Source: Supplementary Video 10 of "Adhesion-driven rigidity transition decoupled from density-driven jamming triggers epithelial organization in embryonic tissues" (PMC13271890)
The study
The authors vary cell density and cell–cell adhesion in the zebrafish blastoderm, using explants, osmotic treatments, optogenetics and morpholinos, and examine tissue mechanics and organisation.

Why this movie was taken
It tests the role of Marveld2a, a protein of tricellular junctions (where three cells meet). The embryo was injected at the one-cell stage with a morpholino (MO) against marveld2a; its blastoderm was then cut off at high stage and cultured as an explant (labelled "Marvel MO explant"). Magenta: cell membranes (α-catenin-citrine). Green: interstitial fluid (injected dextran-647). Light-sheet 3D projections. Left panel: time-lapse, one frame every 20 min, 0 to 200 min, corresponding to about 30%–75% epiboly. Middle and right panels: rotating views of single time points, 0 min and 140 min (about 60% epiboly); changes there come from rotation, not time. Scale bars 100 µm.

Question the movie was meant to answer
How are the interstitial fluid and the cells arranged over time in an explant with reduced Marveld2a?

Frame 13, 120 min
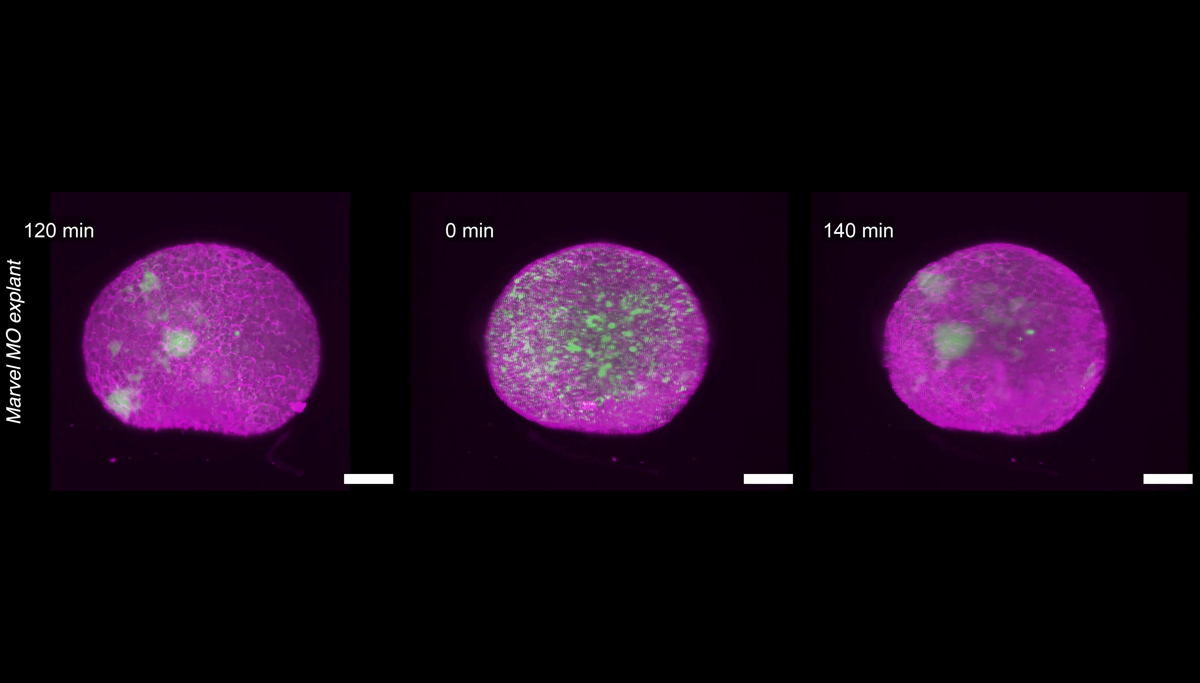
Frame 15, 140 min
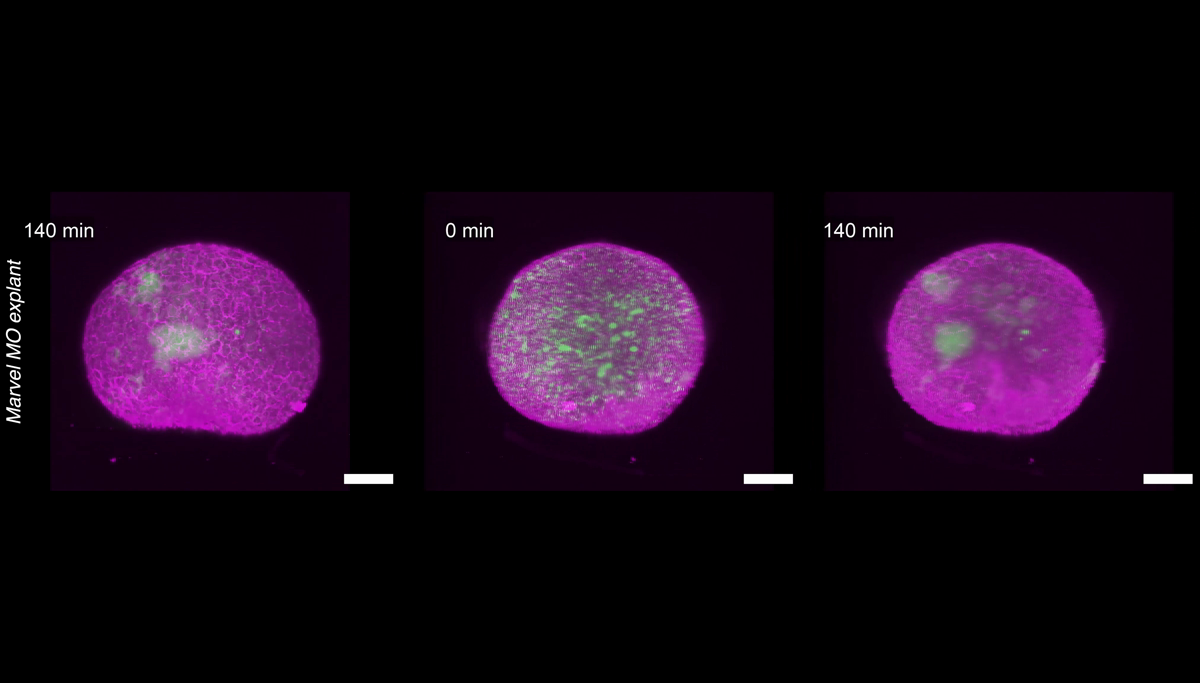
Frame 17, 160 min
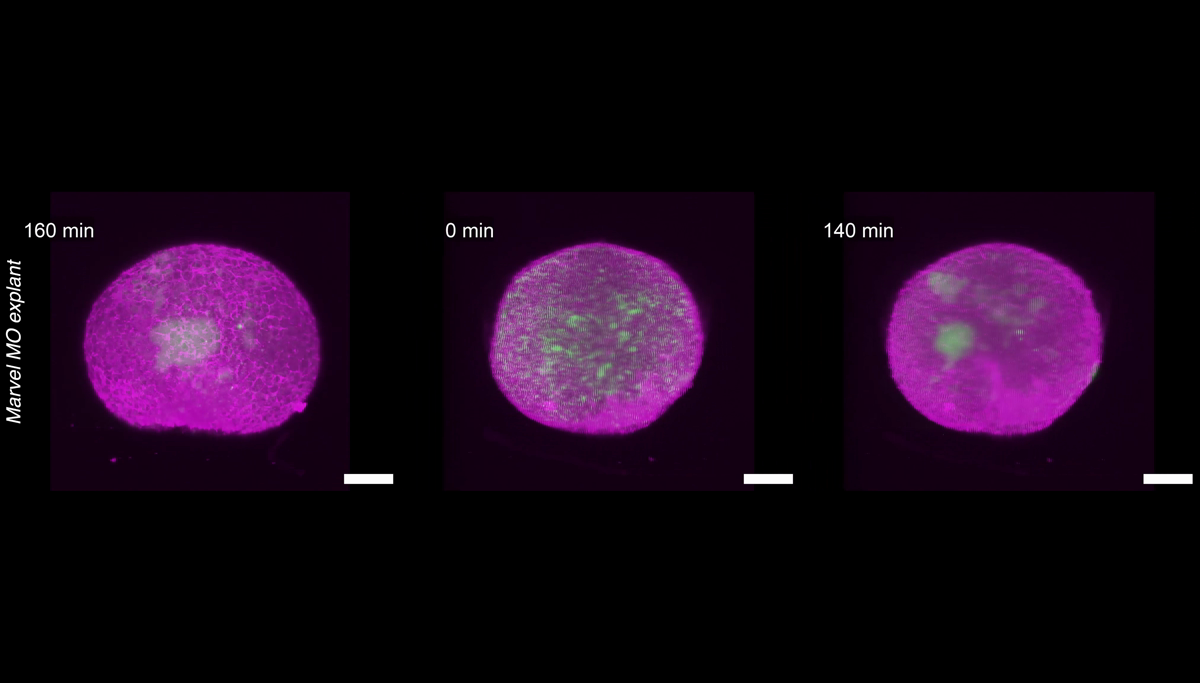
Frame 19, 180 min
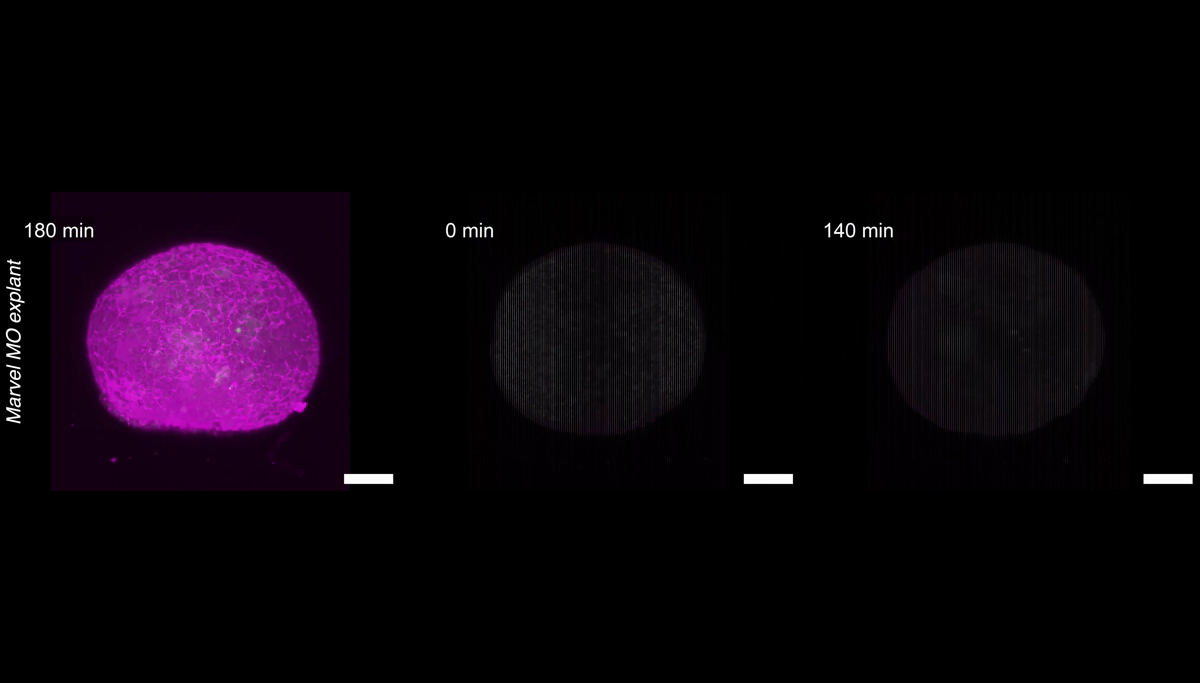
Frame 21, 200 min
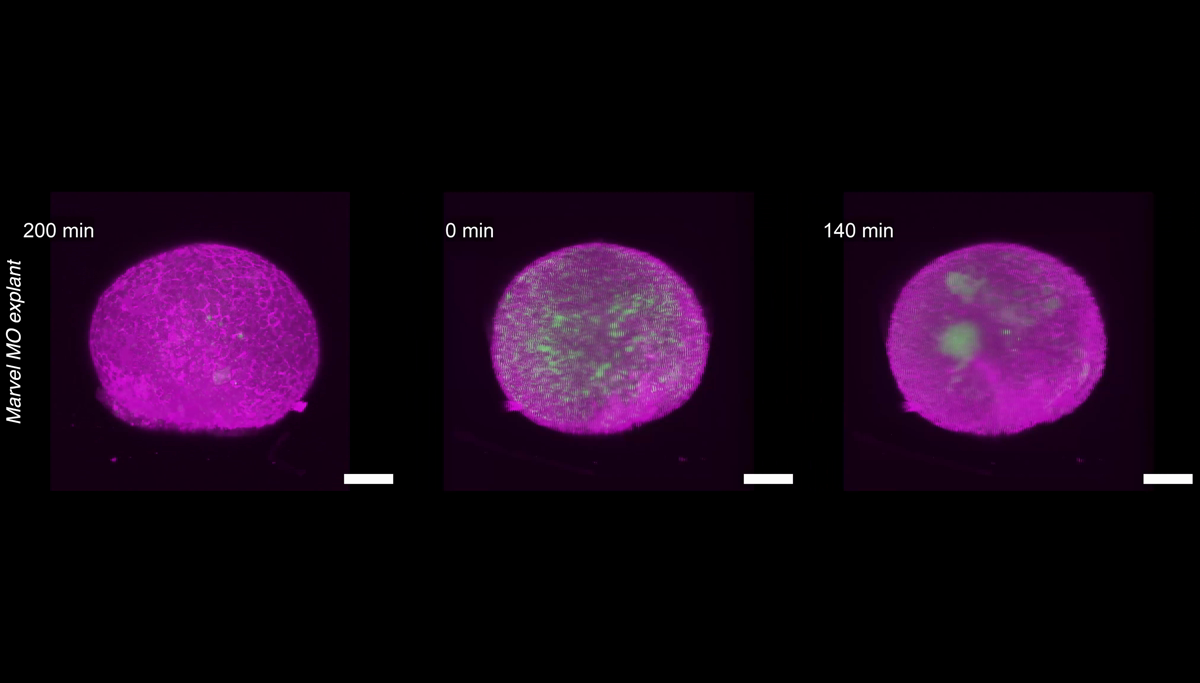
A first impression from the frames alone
The dominant lumen broadens and pales, then collapses within one 20 min interval. Seen: the central pool reaches about 11,000 µm² in projection at 140 min. It is about 10% wider but paler at 160 min, a haze at 180 min and nearly gone at 200 min. No comparable pool appears in view. Simple coarsening should end in one lasting reservoir, and the companion control-morpholino explant keeps its lumen. Inference: the pool may thin or dilute before it fails, either by leaking through corners weakened by low Marveld2a or by tissue re-adhering and dispersing the fluid. Widening just before loss hints that the pool flattens first. A compact droplet stayed bright to 180 min, so bleaching alone is unlikely.

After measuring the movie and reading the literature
Fluid pools form, then empty one by one
In one zebrafish tissue ball treated to reduce Marveld2a, all three large pools of dyed fluid formed and then vanished one after another, the largest between 160 and 180 minutes, with faint dye outside and slight shrinkage of the ball; leakage to the outside is likely but was not directly tested.

What is untested comes first. This is one explant seen in projection, with no assay of dye in the medium, no rotated view after 140 min and no rescue. Cause and generality therefore stay open.

What is seen is clear. Interstitial dextran gathers into pools, as in the control. All three large pools are then lost in turn: bottom-left by 140 min, top-left largely by 160, centre between 160 and 180. The central pool reaches about 11,000 µm² and loses 83% of its summed signal in that one interval. One small pool survives to 200 min.

The first reader thought the pool thinned before failing. It did not measurably do so: its summed signal rose 13% from 140 to 160 min, and most of its 20% paling matches a 13% fall in the control lumen.

Where did the fluid go? Total dextran loss matches the control until 160 min, then exceeds it, 33% versus 12% in the collapse interval. The outline shrinks while the control's does not. Faint green appears outside the left side from 120-140 min, covering up to 0.6 of the adjacent ring, while the right side falls to 0.03 and the control never exceeds 0.06. The left lower margin becomes ragged. Drainage to the outside is my best reading, about 55%.

Two measurements count against a simple burst. The outside signal does not rise again when the largest pool is lost, and shrinkage began at 80 min. Dispersal through reopened gaps remains a serious rival, since morphant embryos have fewer closed tricellular contacts.

Three of three other movies with lumens keep them, but only the control-MO movie runs as long as this one. The Lsr explant forms no lumen yet loses nearly all dextran late, with an ambiguous exterior haze.

Loss of a tricellulin barrier, which normally blocks molecules up to about 10 kDa, could leak the 10 kDa dextran used here. A reopened wound or a failing explant fits equally well.

The paper reports compromised lumen formation and scores Marveld2a explants 6 good, 8 abnormal, 3 none. It shows no Marveld2a explant series in Fig. 5b and I found no mention of collapse. The nearest published case, claudin5a knockdown in Kupffer's vesicle, infers leakage from poor inflation. What remains new is small: formed pools can be lost in sequence in one such explant. It suggests separating lumen formation from retention in the scoring.

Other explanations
1. Internal dispersal into reopened gaps (about 25%). For: no fresh exterior rise at the central collapse; Fig. 4h,i shows fewer closed tricellular contacts in Lsr/Marveld2a morphant embryos, so porous tissue could take up the fluid; thin spread may be invisible in a projection. Against: background fell 28 to 23 with no local rise; outline shrinks.
2. Wound reopening or deterioration unrelated to Marveld2a. This is a cause within the drainage account, at least as likely as a junction-specific leak. For: ragged margin; one-sided exterior signal; 9 of 19 control-MO explants score abnormal or no lumen. Against: the Lsr explant also loses nearly all dextran, though 1 explant cannot separate causes.
3. Pool moves deep or to the far side (about 12%). For: no rotated view after 140 min; depth dims signal. Against: two other pools also lost; total signal and outline fall.
4. Bleaching or scaling alone (under 5%). Against: control lumen -12% in the collapse interval; a droplet stays at 160-180 grey at 160-180 min and the small pool to 200 min. The droplet does fall to 101 at 200 min.
5. Thinning or dilution before failure (first reader): not supported; summed signal rises to 160 min and paling is mostly shared with the control.

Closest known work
Nearest: PMC5542556 (opened). Same: zebrafish lumen that under-inflates when a paracellular seal protein (claudin5a) is knocked down, inferred to leak. Differs: Kupffer's vesicle, bicellular protein, a small lumen persists; authors say a dextran test is still needed. Left as new: loss of already formed pools, in sequence, in 1 Marveld2a-MO explant, with tracer loss.
PMC13271890 (source, opened): same movie; fluid leaks out in MZpky embryos with a disrupted outer layer. Differs: no leak or collapse reported for morphant explants in what I read.
PMC6888685 (opened): tricellulin knockdown in MDCK C7 raises water flux and, with strong knockdown, 4 kDa dextran passage; cites a 10 kDa limit. Differs: flat monolayer.
PMC8445475 (opened): theory; lumens coarsen to one or collapse together. Differs: here coarsening is followed by sequential loss.
PMC8346120 and PMC8010963 (abstracts only): LSR and water transport; tricellulin and macromolecule barrier.

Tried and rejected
Bleaching alone: rejected against the control lumen and persistent objects. Splicing: frames simply come in pairs. Thinning before collapse: not supported. Colour-difference map of exterior dye: rejected, because a background step at 140 min also occurs in the control; raw green was kept and rechecked in both frames of each pair and against control. A fresh exterior burst at the central collapse was looked for and not found. Wild-type explant exterior: outline unreliable, discarded. Lsr haze at 160 min: hard edges and one time point, ambiguous. Rotating panels: end at 140 min, cannot test later depth.

